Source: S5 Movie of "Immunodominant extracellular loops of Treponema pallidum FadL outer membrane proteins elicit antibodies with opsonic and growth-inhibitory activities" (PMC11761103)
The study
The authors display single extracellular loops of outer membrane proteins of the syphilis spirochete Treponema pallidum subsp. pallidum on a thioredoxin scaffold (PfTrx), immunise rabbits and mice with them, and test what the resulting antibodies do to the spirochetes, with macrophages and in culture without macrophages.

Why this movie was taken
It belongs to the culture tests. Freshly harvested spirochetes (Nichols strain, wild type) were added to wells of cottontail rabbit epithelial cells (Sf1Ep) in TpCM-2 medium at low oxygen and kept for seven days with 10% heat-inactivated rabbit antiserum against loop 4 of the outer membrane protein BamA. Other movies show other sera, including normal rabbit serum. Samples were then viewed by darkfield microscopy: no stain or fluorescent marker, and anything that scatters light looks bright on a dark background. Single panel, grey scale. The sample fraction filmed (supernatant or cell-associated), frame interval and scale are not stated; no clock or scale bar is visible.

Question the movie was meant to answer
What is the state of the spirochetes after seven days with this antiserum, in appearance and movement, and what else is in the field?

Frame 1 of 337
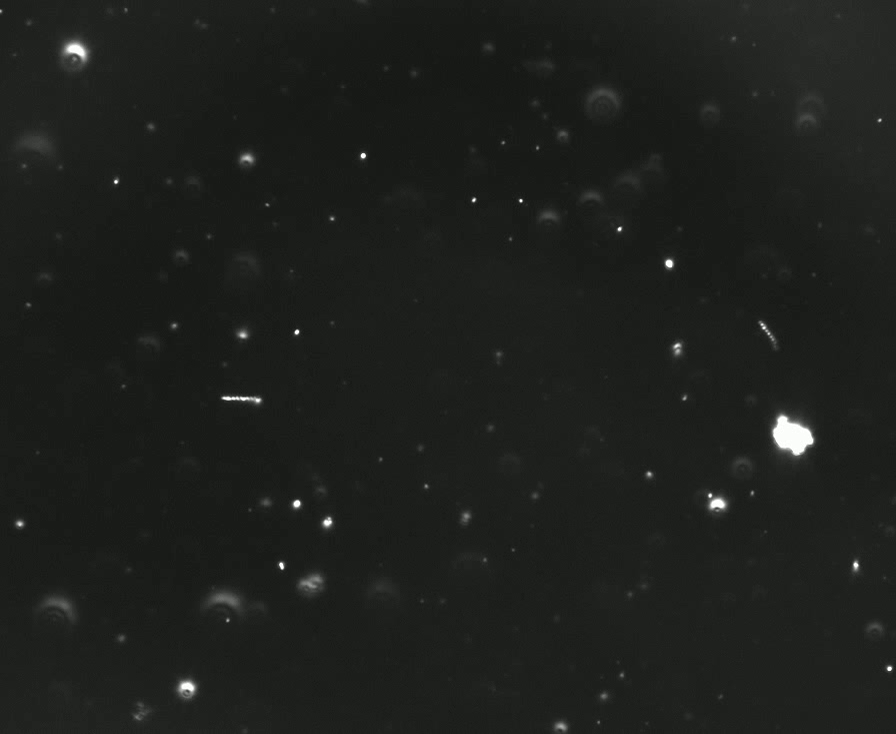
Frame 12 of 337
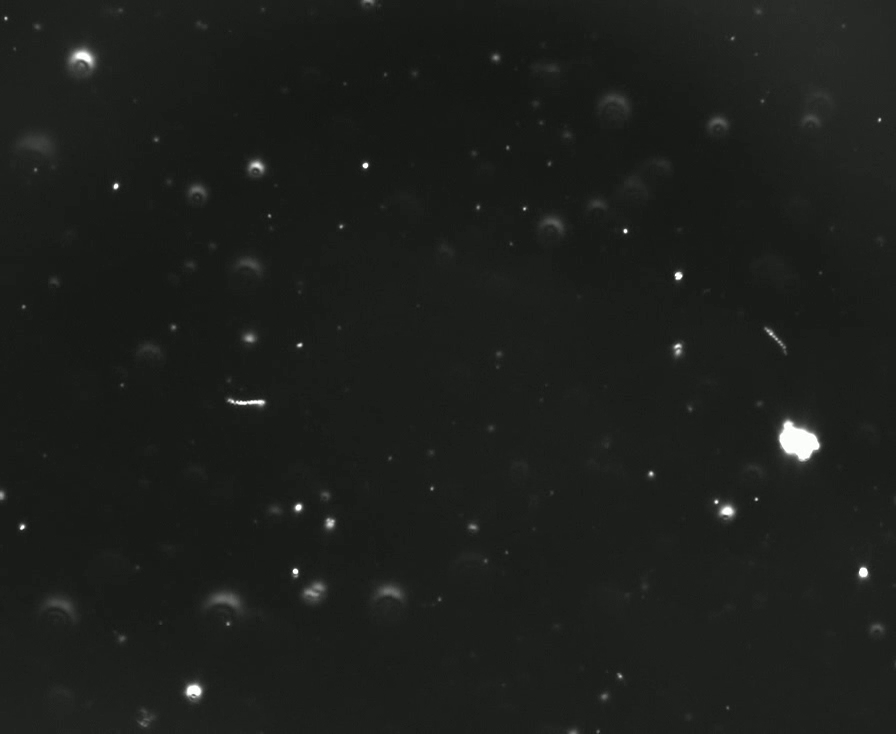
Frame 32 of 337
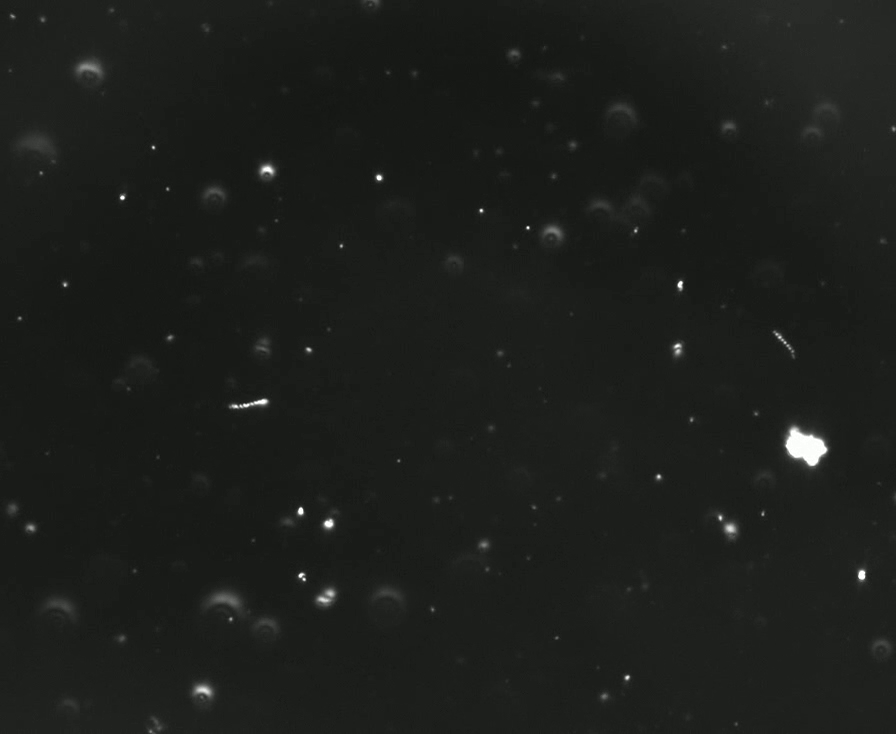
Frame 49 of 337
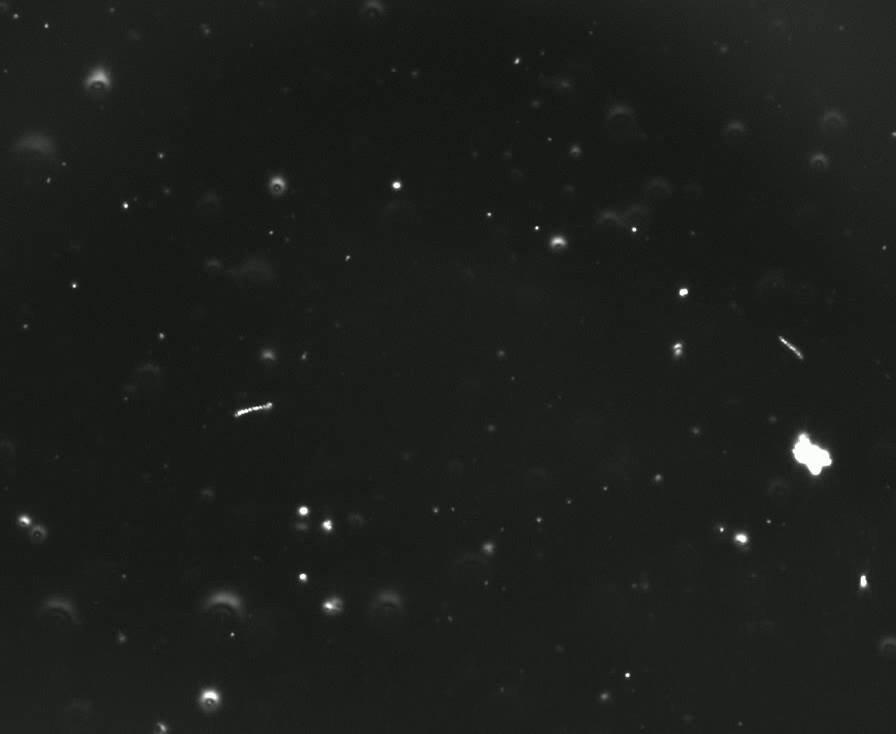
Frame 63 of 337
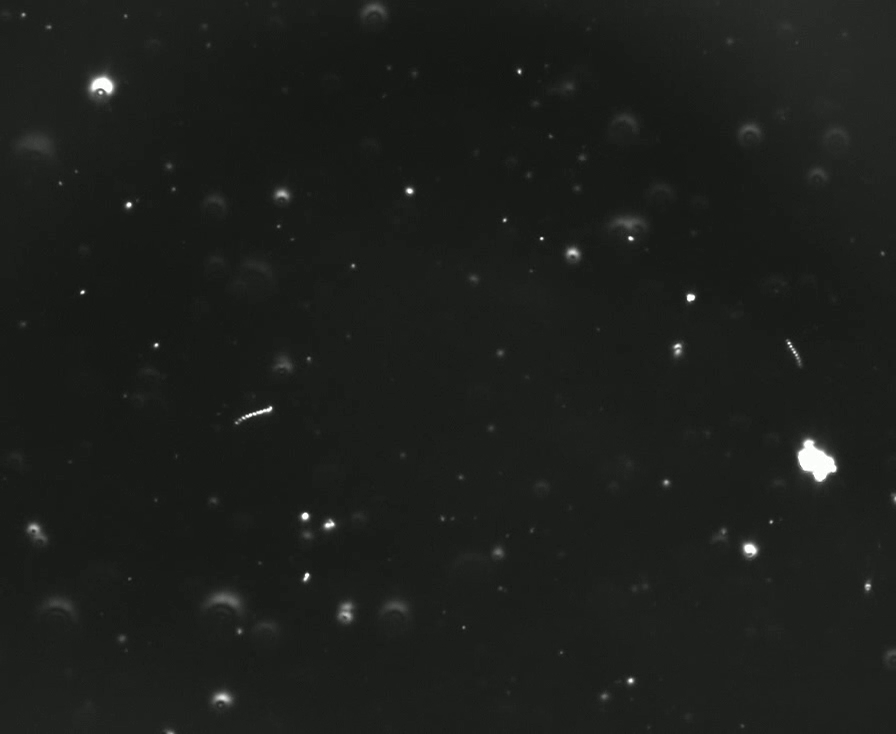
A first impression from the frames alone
Coiled spirochetes that turn but send no travelling bend: shape and motility appear uncoupled. Seen: both cells show evenly spaced helix beads whenever they lie in focus (for example frames 12, 63, 79, 235, 289). Over the whole movie neither swims or passes a bend along its body. Established: T. pallidum bends and spins by rotating periplasmic flagella, and the earlier notes record rapid kinking and straightening in the normal-serum movie. Inference: BamA loop 4 antibody, or a downstream loss of membrane integrity or energy, may stop the motors while the cell cylinder and flagella still hold the helix. Dead but structurally preserved cells look the same. Only two cells are available, and slow spin of a straight cell could be missed.

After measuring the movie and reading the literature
Antibody-treated syphilis spirochetes keep coils but stop bending
After seven days with rabbit antibody against BamA loop 4, both recognisable syphilis spirochetes in one filmed field still look like corkscrews but make no active bends; their turning fits passive jitter and drift, and the paper already reports this loss of motility.

Treponema pallidum moves by rotating flagella housed under its outer membrane, which makes the living cell spin and bend (established knowledge). The first reader saw two coiled cells that did neither, and proposed that shape and motility were uncoupled.

The tests that would decide the cause, a viability or membrane-potential dye and regrowth of these same cells, cannot be run on this movie. What follows concerns two cells in one field.

The observation holds for 2 of 2 cells. Both show regular beads, the projected turns of the helix, when in focus. Their bend changes by about 2 degrees per frame and never jumps by more than 15. Movie medians are 6 to 18 degrees in normal rabbit serum, two periplasmic-target sera and mouse anti-BamA loop 4 serum. Following beads in the cell's own coordinates, the far cell shows no sustained spin, although about one slow roll over the whole movie would escape notice. The cell near the clump can be judged only for the first third, before it defocuses. Their turning spreads roughly as passive diffusion would, with some added drift.

Several measurements weaken the case. The bend wanders and changes sign, so the cells are not strictly rigid in projection. Bead drift and net displacement overlap with control cells, and actively bending normal-serum cells do not swim away either. Two of twelve normal-serum tracks are just as quiet. The contrast is therefore one of frequency, from one field per serum.

The state also appears in 2 of 2 tracked immune-serum cells, so it is not specific to BamA antibody.

The interpretation is only partly supported. Immobility with a kept helix is seen; a specific stop of the motors is untested. The simplest account is immobilised, probably dying or dead, cells whose wall keeps the coil. Later work found about 96% of spirochetes permeable to propidium iodide after this treatment, with uniform staining and reduced metabolism. Partial regrowth after antibody removal means that a stalled living cell cannot be excluded; the authors attribute it to a surviving subpopulation.

The source paper cites this very movie for loss of motility. In the passages read it does not mention retained coils, and for immune serum it speaks of severe deterioration. That these recognisable cells look geometrically preserved is a small qualification, and a biased one, because lysed cells can no longer be recognised.

I judge this an ordinary, already reported effect, now measured.

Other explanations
1. Alive but reversibly stalled: about 12% for these cells. For: partial regrowth of the population. Against: ~96% PI-positive and low metabolism; the authors attribute recovery to a surviving subpopulation.
2. Handling or slide effect unrelated to antibody: about 5%. For: 2 of 12 quiet normal-serum tracks, one with vertical bead stripes; time on the slide not given in the text read. Against: most tracks in S2 and all in S3, S4, S10 bend more (38 of 40 at or above 3 deg/frame), though the slowest of these (3.5-3.9) are not far above.
3. Slow activity missed: about 3%. Roughly one roll over the movie in the far cell, and later rotation of the defocused clump-side cell, cannot be excluded. Aliasing of fast spin is unlikely but untested.
4. Active turning: not supported; similar spread in immune-serum cells, though turning alone did not separate quiet from active cells.

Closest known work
Nearest: PMC11761103 (source, opened): same movie, same loss of motility. Left as new: only the measurement, and the remark that 2 of 2 recognisable cells keep their coil.
PMC12808356 (opened): same antibody, GFP strain; uniform PI staining, reduced metabolism, limited recovery, no spirochetes recovered from lesions. No bending or helix analysis in passages read.
PMC11708019 (opened): ~96% PI-positive with anti-BamA ECL4, read as outer-membrane damage; no motion analysis of treated cells in passages read.
PMC10478084 (search result only): monoclonal to BamA ECL4; not opened.

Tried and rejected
FFT bead period: unstable between cells (3.7-11.6 px), not used as a scale or pitch. Net bead drift and displacement overlap between quiet and active cells, so bend change carries the comparison. Edge or overlap jumps discounted: S1 cell x151 in its first ~15 frames, main cell x766 after ~300. Fisher test (4/4 quiet in S5+S1 against 2/40, p=0.0001) and Mann-Whitney p=0.003 are descriptive only: cells in one field are not independent wells, and the 3-degree cut was chosen after seeing the data. One close-up of a quiet S2 cell was lost as it drifted out of the crop. S6-S9 not opened.

